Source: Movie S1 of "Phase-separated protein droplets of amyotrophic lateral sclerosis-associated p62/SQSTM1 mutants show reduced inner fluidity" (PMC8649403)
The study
P62 is an adaptor protein for selective autophagy that gathers into bodies in the cell together with ubiquitinated proteins. The authors compare wild-type p62 with disease-related missense mutants in its LC3- and KEAP1-binding regions, testing partner binding, NRF2 activation, autophagic turnover and the physical properties of the p62 structures.

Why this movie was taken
It is the wild-type member of a set of ten time-lapse movies (S1 wild-type, S2-S10 mutants). GFP-p62 is shown in greyscale; bright areas are GFP-p62-positive structures. According to the text, the cells are p62-deficient Huh-1 cells (human liver cancer line) in which GFP-p62 was switched on with doxycycline for 48 h; the movie legend itself does not name the cells. Single panel, no other marker. The printed clock runs from 5 min to 2 h 59 min in the usable frames; the frame interval is not stated. Scale bar 10 µm.

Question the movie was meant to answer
How do wild-type GFP-p62 structures behave in living cells over about three hours, in position, shape, size and number?

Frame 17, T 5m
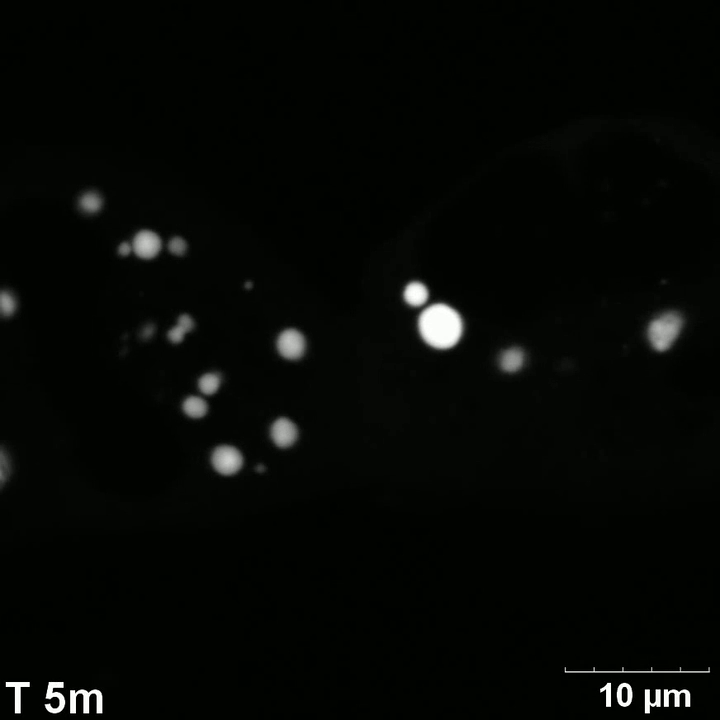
These cells concentrate p62, an adaptor that ties ubiquitinated cargo to the autophagy machinery, into dense bodies. From other work, p62 links into filaments through its PB1 domain, and polyubiquitin chains cross-link it into condensates that fuse and slowly exchange molecules (PMC5939046). In Huh-1 cells such bodies flow sluggishly enough to have been called gels (PMC7782522). Their LC3-binding region recruits autophagic membrane, while their KEAP1-binding region captures KEAP1 and so frees NRF2. Production and fusion should enlarge the bodies, and autophagy should remove them; this movie tests how wild-type bodies balance those processes and whether they behave like liquid.

After 48 h of induction, GFP-p62 has already condensed: the bodies far outshine the faint cytosol, which dimly outlines what are probably two neighbouring cells. Each has a large p62-poor area, probably its nucleus, with bodies lying in the cytoplasm beside it. One cell holds a dozen or so bodies, from specks of about half a micrometre to spheres of about 2 µm; the other holds fewer, including one about 3 µm across, beside a smaller sphere. That body is saturated, so its p62 content cannot be judged and its width may be slightly exaggerated.

The round outlines suggest surface tension, as in a droplet, but shape alone does not prove fluidity. Several bodies sit in close pairs, and one is lumpy, perhaps a cluster caught mid-fusion or one too stiff to round up. Only time will separate these.

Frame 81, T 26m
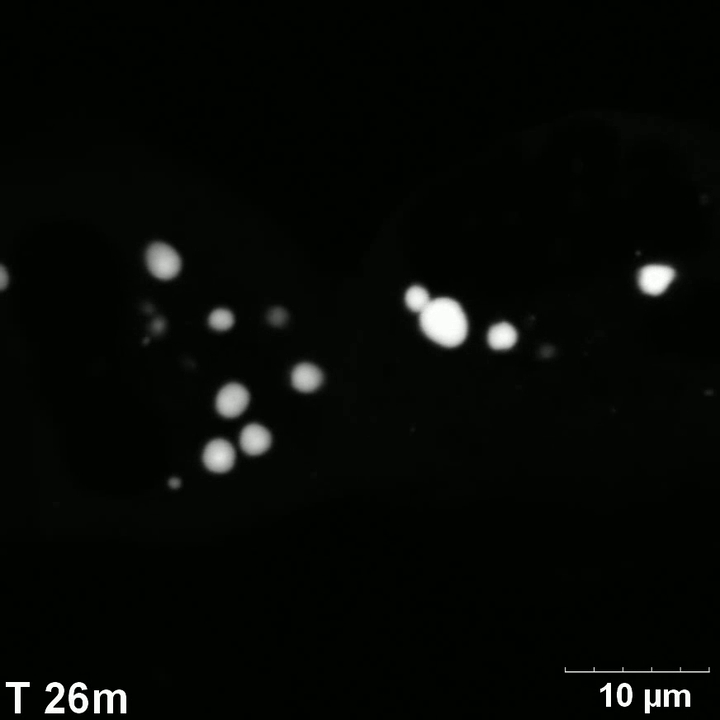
The wild-type p62 bodies are coalescing like viscous droplets, so p62 is being pooled into fewer, larger bodies. In the cell with many bodies, two neighbours about 1.7 µm wide touch by 8 min, form a peanut by 12 min, lose their waist by about 19 min and are nearly round at 26 min. A smaller dumbbell rounds up too, and nearer the cell edge two bodies meet at about 15 min and merge into one ovoid.

Surface tension probably drives this rounding. Taking 10-15 minutes at this size, it suggests slow flow inside, as expected if PB1 filaments and ubiquitin cross-links must keep breaking and re-forming. In the neighbouring cell, the lumpy body has compacted, which favours a slowly fusing cluster over a rigid one, although it still has a corner.

Contact may not be enough: the largest body has become oval and touches its small companion, yet both remain distinct. Dimming or vanishing specks could simply have left focus, so autophagic removal is not shown.

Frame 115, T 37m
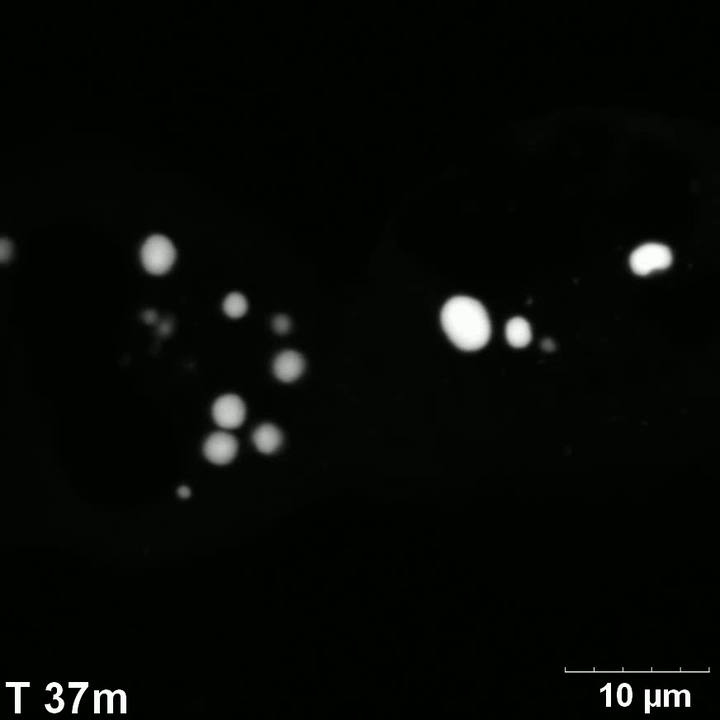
In the cell with the largest p62 body, its smaller companion has now fused into it, so my doubt about that pair is settled: contact was only a delay before fusion. A broad neck joins them by 28 min, the companion is reduced to a teardrop's tip by 30 min, and the merged body is a smooth oval about 3.5-4 µm long by 35 min. Once p62 networks bridge the interface, surface tension probably pulls the smaller body in, so opening that bridge may be the slow step.

The formerly lumpy body smooths to an oval by about 30 min, then elongates and gains a notch by 37 min. It lies in a narrow strip of cytoplasm between the probable nucleus and a smaller rounded p62-poor compartment, and the notch is on the side toward that compartment. The compartment is therefore a candidate for pressing on it, though the body may have turned to show an uneven side; fission is not shown.

In the neighbouring cell, the bodies wander by micrometres, probably carried by cytoplasmic movement. Two come almost into contact by 35 min yet stay distinct. A smaller body brightens and fades again, which fits drifting through focus better than degradation.

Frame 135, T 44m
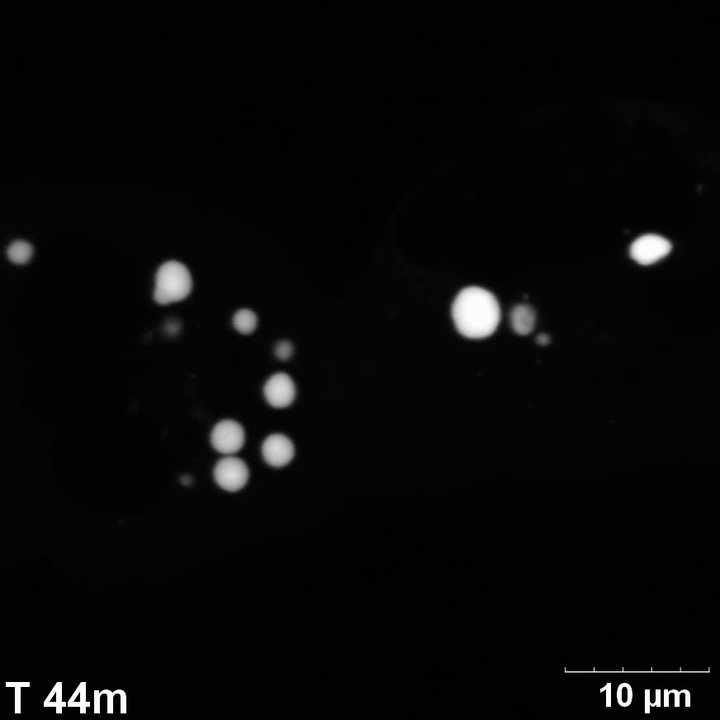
Wild-type p62 bodies keep moving through the cytoplasm and merging. In the cell with the largest body, a neighbouring body about 2 µm across loses most of its GFP-p62 signal between about 41 and 44 min, with no sign of fusing. Its edge blurs and it looks mottled, while the largest body stays bright and a nearby speck brightens, so bleaching or a general focus shift is unlikely. Autophagic delivery could dim it, because lysosomal acid quenches GFP, but three minutes would be fast for a body this size: in other cells, p62 bodies were cleared by autophagy over hours (PMC7782522). The body has more probably drifted out of the focal plane by itself, though no lysosome marker can settle this.

The merged largest body relaxes toward a sphere, and the notched one fills in to a lemon shape, which argues against fission.

In the neighbouring cell, a small body drifts into focus, touches a 2.5 µm body at 42 min and is a broad-based bulge by 44 min. Two larger bodies nearby stay side by side unfused, again suggesting that contact alone is not enough, though they may lie at slightly different depths.

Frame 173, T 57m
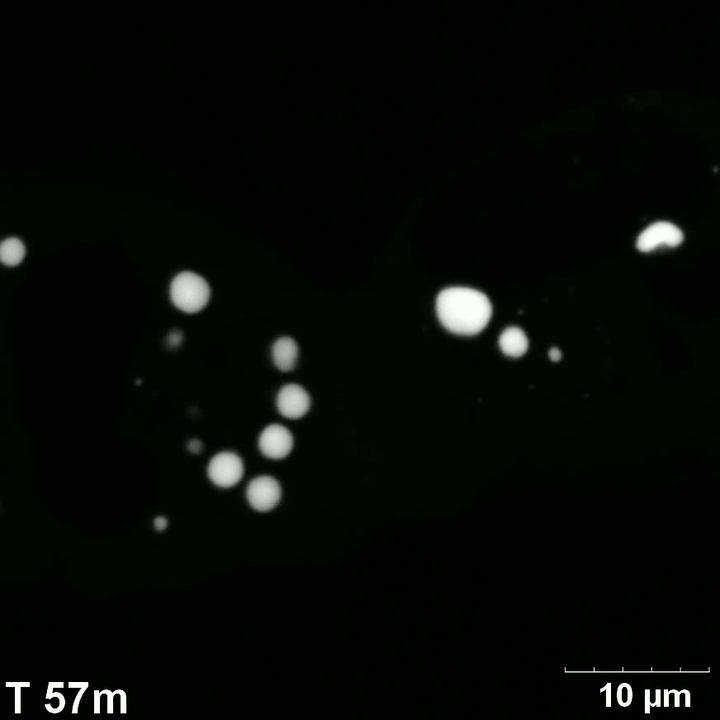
The dimmed p62 body regains full brightness between about 46 and 50 min as a 2 µm sphere. Acid-quenched GFP in a lysosome would be unlikely to recover this way, so the body had probably just left the focal plane and returned.

Coalescence continues in the neighbouring cell. The small bulge is absorbed by about 50 min, leaving a near-sphere almost 3 µm wide, and two smaller bodies overlap at 52 min, form a stubby rod at 55 min and are a short oval at 57 min. Yet two larger bodies that stayed side by side for over ten minutes pivot around each other, then separate intact. If they truly touched, no network bridged them, perhaps because their surfaces were already crowded with bound partners.

The lemon-shaped body bends into a crescent, and the largest body flattens. Surface tension alone would round them. The crescent is wedged between the probable nucleus and a smaller rounded p62-poor compartment, and its hollow faces that compartment, so a neighbouring organelle probably indents this soft body; membrane wetting is another possibility. What flattens the largest body is not visible.

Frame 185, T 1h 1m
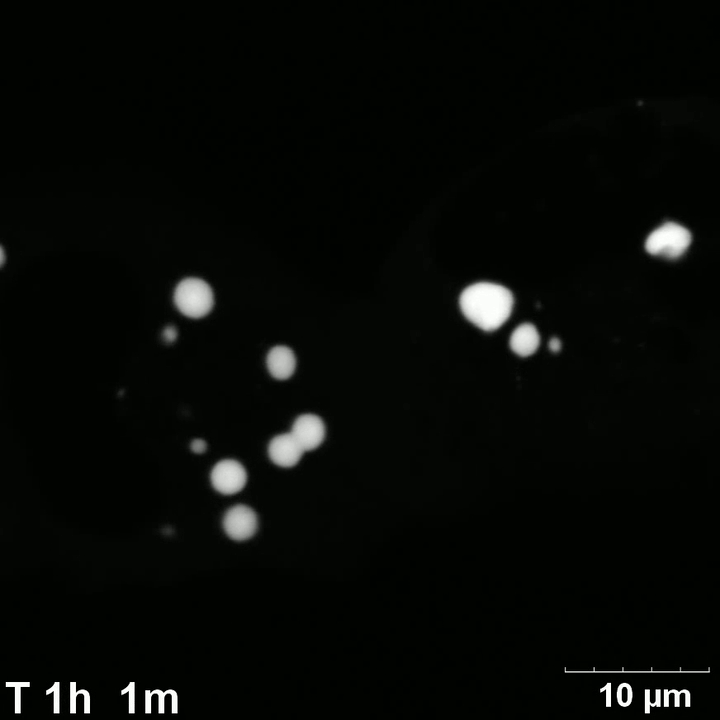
A second pair of large p62 bodies begins to coalesce in the cell with many bodies. Two spheres about 2.4 µm wide drift together, meet by 59 min and share a widening waist by 1 h 1 min. Their centres are now closer than one diameter, which suggests a p62 bridge has opened, although partial overlap in depth is possible. Bridging within a couple of minutes contrasts with the pair below, which comes almost into contact at 58-59 min and then parts intact. Whether an encounter leads to fusion therefore seems to vary, perhaps with how closely the surfaces meet. The earlier rod-like merger is still slightly oval, fitting slow internal flow.

In the neighbouring cell, the largest body is drawn into a rounded triangle, and the crescent's hollow partly fills with dimmer GFP-p62 as its outline turns irregular. The crescent may be a cup seen from a changing angle. Both shapes favour soft bodies moulded by unlabelled surroundings, though local stiffness remains possible.

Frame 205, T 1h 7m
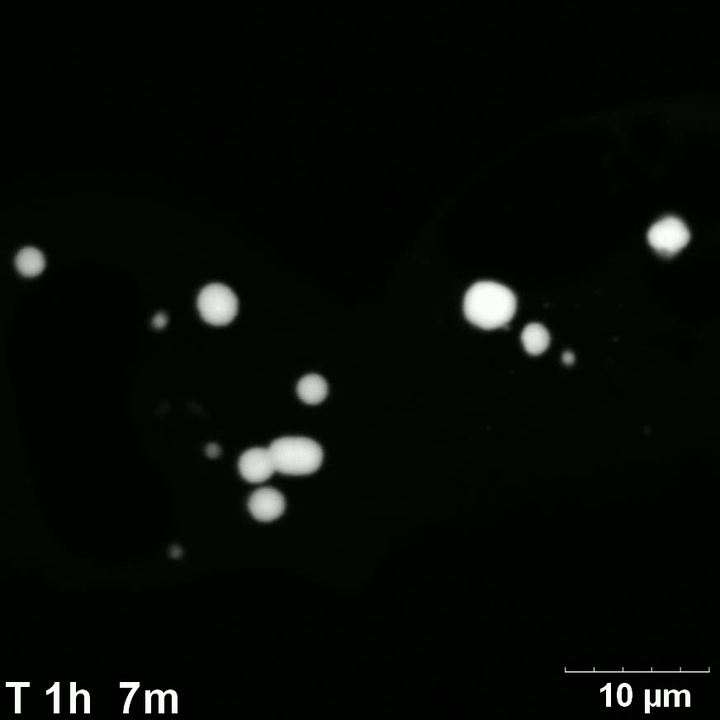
The second large pair of p62 bodies is now clearly coalescing, so overlap in depth is no longer a good explanation. Its waist shallows by 1 h 3 min and is gone by about 1 h 5 min, leaving a stubby rod 3.8 by 2.8 µm at 1 h 7 min. The earlier rod-like merger has finished rounding, about 10 minutes after its bodies overlapped, so both follow the slow, viscous course seen before.

A third body of about 2.5 µm meets the rod near 1 h 6 min and a neck appears by 1 h 7 min, probably a new p62 bridge. This body has just come close to its lower neighbour without joining it. Fusion therefore seems to depend on each encounter, and a surface generally blocked by bound partners becomes less likely for this body.

In the neighbouring cell, the rounded triangle relaxes toward a sphere and the crescent's hollow mostly fills. Recovery favours soft bodies over local stiffness, although the cup may also have turned.

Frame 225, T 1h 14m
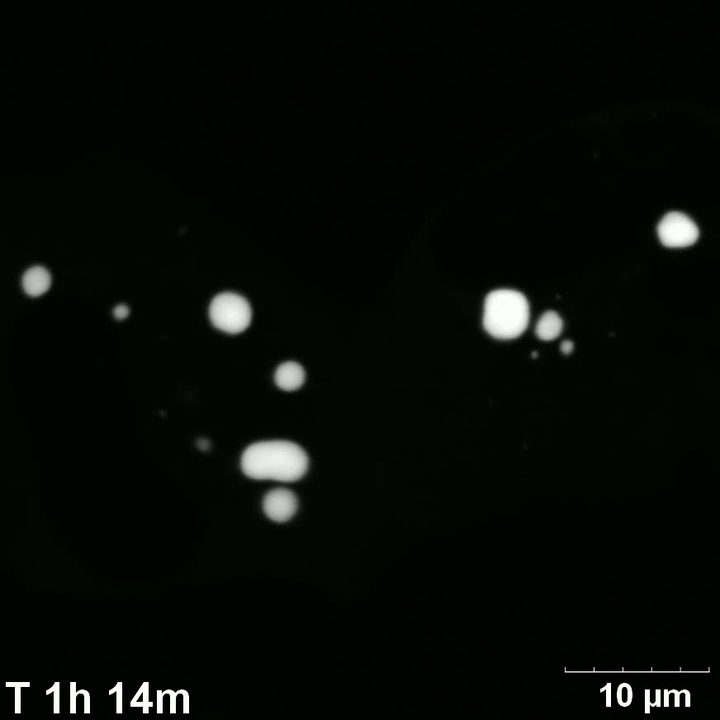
The p62 body that met the rod is now being drawn fully into it, so three spheres of about 2.4-2.5 µm have pooled into one body within about 15 minutes. The notch between them persists to 1h12m, then fills until only a faint dip remains, and the whole shortens from 5.9 to 4.7 µm. Surface tension is probably pulling slowly flowing p62 inward; this mass still has to round up. The lower sphere has drawn close, but a thin dark gap still separates it, so its readiness to fuse has not yet been tested.

In the neighbouring cell, the largest body relaxes to nearly round by 1h12m, then acquires flattened sides within about a minute. Such quick squaring favours outside pressing on a soft body, though turning could contribute. The former crescent stays filled but angular. The 2 µm companion dims and partly recovers, which fits moving through focus, not degradation.

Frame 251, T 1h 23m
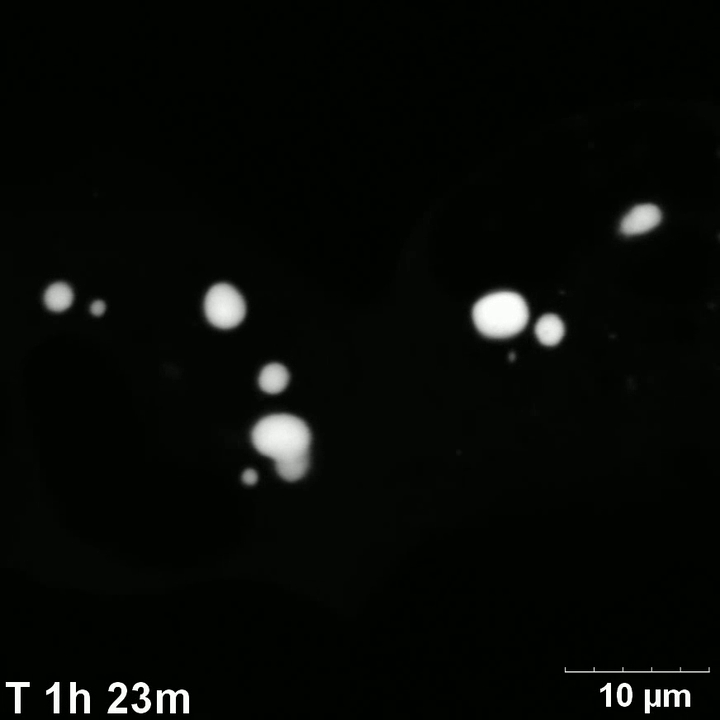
The p62 bodies keep coalescing, and small ones finish faster, as expected if surface tension works against slow internal flow. Beside the largest body, a speck about 1 µm wide joins the 2 µm companion by about 1h18m, remains as a stub at 1h20m and is absorbed into a near-sphere by 1h23m, in roughly five minutes. The three-body mass loses its dip by about 1h18m but is still an oval, about 4.1 by 3.2 µm.

The lower sphere reaches that mass near 1h18m and then overlaps it increasingly, yet stays dimmer with a visible boundary at 1h23m. It may be opening an early p62 bridge, or lie partly at another depth.

The former crescent draws out a thin tail by 1h20m, which mostly retracts by 1h21m. Something unlabelled probably tugged on this soft body, though it could have been absorbing a small body. The largest body rounds, then becomes oval again, fitting continued moulding by its surroundings.

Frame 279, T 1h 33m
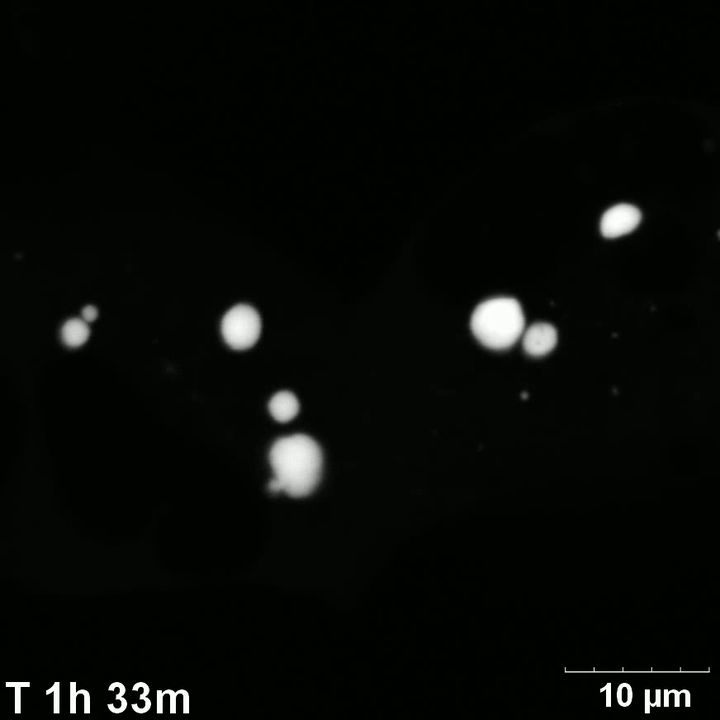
The lower p62 sphere is absorbed into the three-body mass, so the early bridge I allowed for was probably real and four large bodies have now pooled into one. The boundary between them is gone by 1h26m, leaving a pear that becomes egg-shaped by about 1h29m and a blunt oval, about 4.4 by 3.6 µm, by 1h33m. That size roughly matches the two volumes added together, if both are round in depth, which favours true merging over overlap. Slow, viscous rounding again fits tension working against PB1 and ubiquitin cross-links.

A 1 µm body reaches this mass by about 1h29m and is a dim bump on its flank at 1h33m, either starting to fuse or overlapping at another depth. Another small body circles a 2 µm sphere and just meets it, still distinct.

In the neighbouring cell, the largest body stays angular beside its unfused companion. The companion dims and shows a dark central spot, perhaps a p62-poor pocket, or simply an effect of shifting focus; degradation is not shown.

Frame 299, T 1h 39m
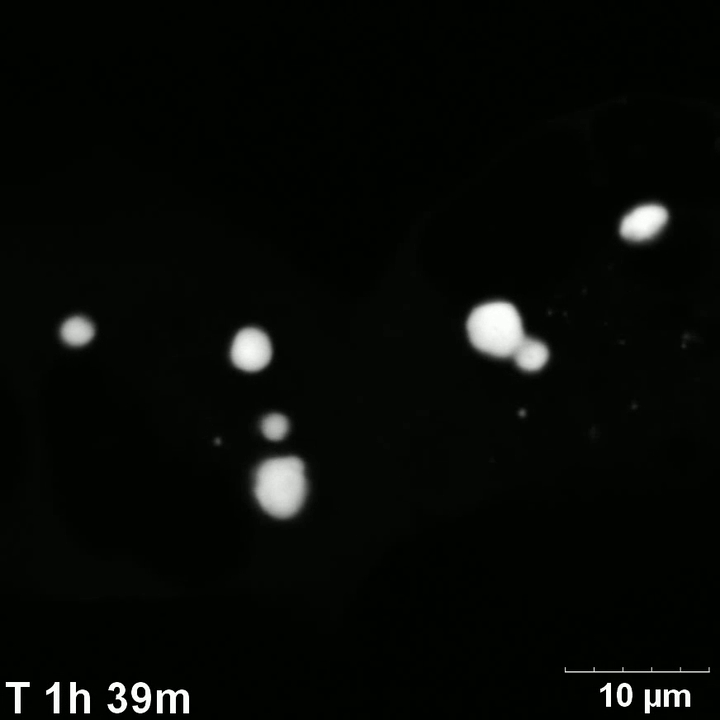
Small p62 bodies are being pooled into larger ones within minutes, again as expected if surface tension works on less material. The body that had just met the 2 µm sphere becomes a knob by 1h34m, then a teardrop's point, and the product is nearly round by 1h38-39m, about five minutes after contact.

The bump on the four-body mass at 1h33m was overlap or bare contact, because that small body stands clear at 1h34-35m. It touches again at 1h36m, forms a broad neck by 1h37m and is absorbed by 1h38m, so its first encounter did not open a p62 bridge but its second did. Meanwhile a dimmer lobe appears on the opposite shoulder and remains as a corner, probably another body arriving from a different depth.

In the neighbouring cell, a hazy link now joins the largest body and its companion, perhaps an early bridge or just blur. The companion's dark spot has largely faded, so a stable p62-poor pocket is less likely. The former crescent stays oval without rounding, which fits continued outside constraint, though local stiffness remains possible.

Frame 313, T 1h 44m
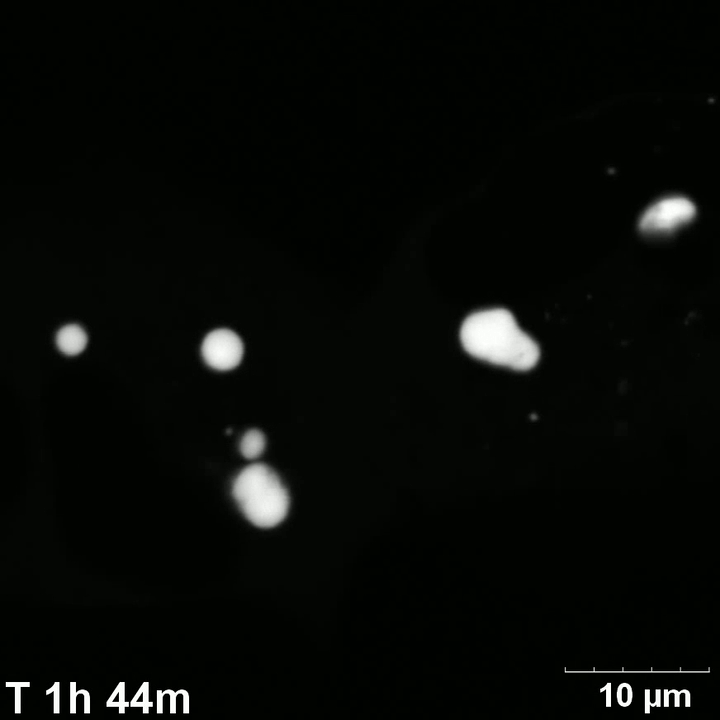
The largest p62 body is now taking in its companion, so the hazy link at 1h39m was probably an early bridge. The pair had lain side by side unfused for many minutes, yet the link becomes a broad neck by about 1h42m and a pear about 5.9 µm long by 1h44m. As with the earlier companion, opening a bridge seems slow, while surface tension pulls p62 together within minutes. A tiny dark dot persists in the companion's lobe, so a small p62-poor inclusion is possible after all.

In the neighbouring cell, the corner on the pooled mass becomes a large lobe with a seam and side notches. It is probably a body moving into the focal plane and perhaps fusing, though the mass may have turned. The small body above nearly touches it but stays separate. The knob-and-sphere merger is now fully round.

The former crescent bends again, its underside dimming, which favours a flexible or cup-shaped body moulded around something unlabelled, or one that has tilted.

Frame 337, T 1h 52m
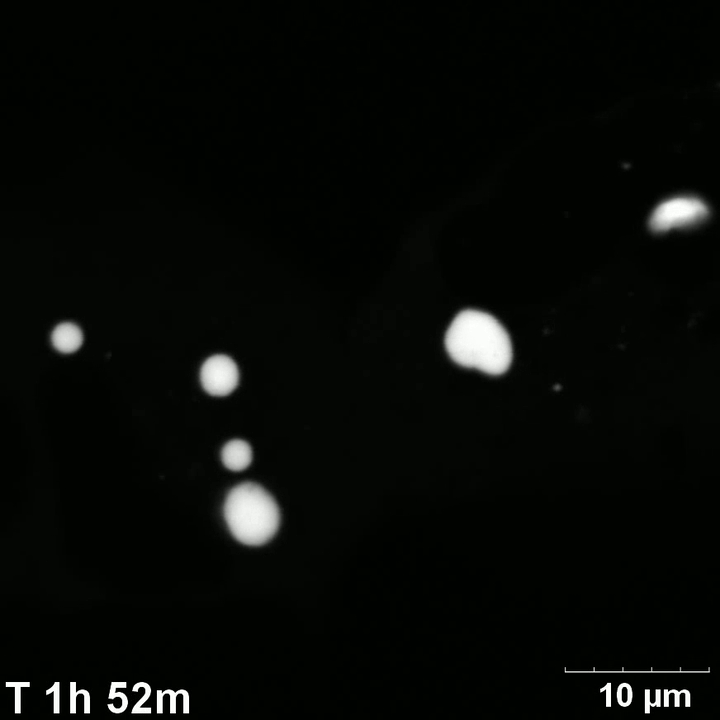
Coalescence is well advanced at both large sites, and p62 is being pooled into single masses. The largest body draws in its companion: the pear shortens to a bean about 5 µm long by 1h52m. One flank of the neck fills by about 1h48m, yet a shallow notch appears on the opposite side and lasts, so this merger has not finished. Tension alone should fill both sides alike, so the merged body has probably turned or something unlabelled indents it.

In the neighbouring cell, the lobe on the pooled mass blurs and dims at 1h47-48m, showing that it sat partly at another depth. The dim region then brightens and blends in, leaving a seamless oval of about 4.5 by 3.8 µm. Fusion is likely, though rotation could also hide the lobe.

The small body above shows a brief corner as a speck disappears at its side near 1h46m, then rounds to about 2.2 µm, so it probably absorbed that speck. It still has not joined the mass below.

The former crescent is concave again, and its hollow once more faces the rounded p62-poor compartment beside it. This favours repeated indentation by that neighbour, though a tilting cup is not excluded.

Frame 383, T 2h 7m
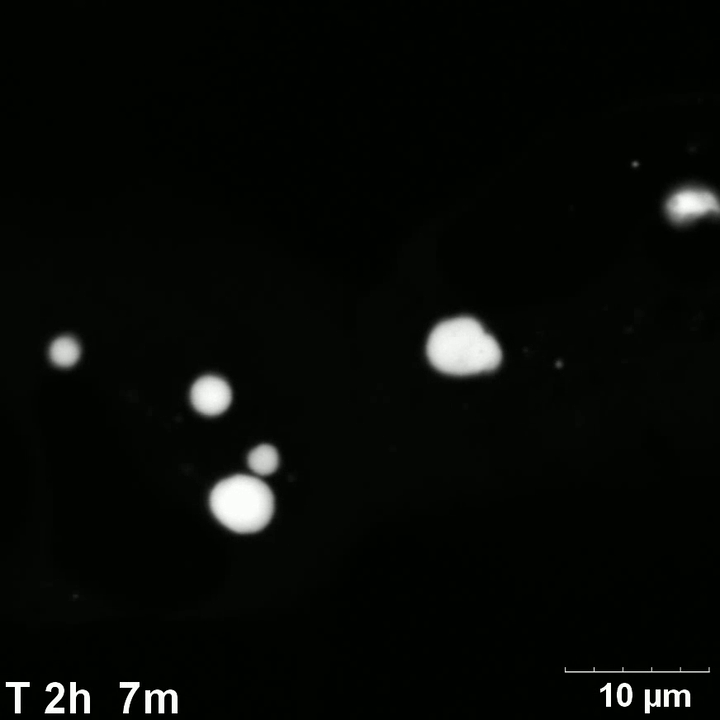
The p62 bodies have entered a slower phase: no new fusion is clear in these 15 minutes, and all the large bodies persist. With fewer left, encounters should be rarer, but encounter is not the only limit. The 2.2 µm body swings around the pooled mass and sits against its shoulder from about 2h2m, yet at 2h7m it remains a separate, dimmer sphere. Either no bridge has opened, or it lies partly at another depth.

The pooled mass is nearly round by 2h2m, then widens into a mild oval across its former long axis, so soft deformation or turning now outweighs simple relaxation.

The largest body compacts until about 2h2m, then lengthens to about 5.3 µm, with a lobe marked off by a new notch on the opposite flank. It has probably rotated or been indented by its surroundings; a stiffer companion-derived lobe is possible, and fission is not shown.

The crescent stays concave until about 2h5m, then blurs as it drifts partly out of view.

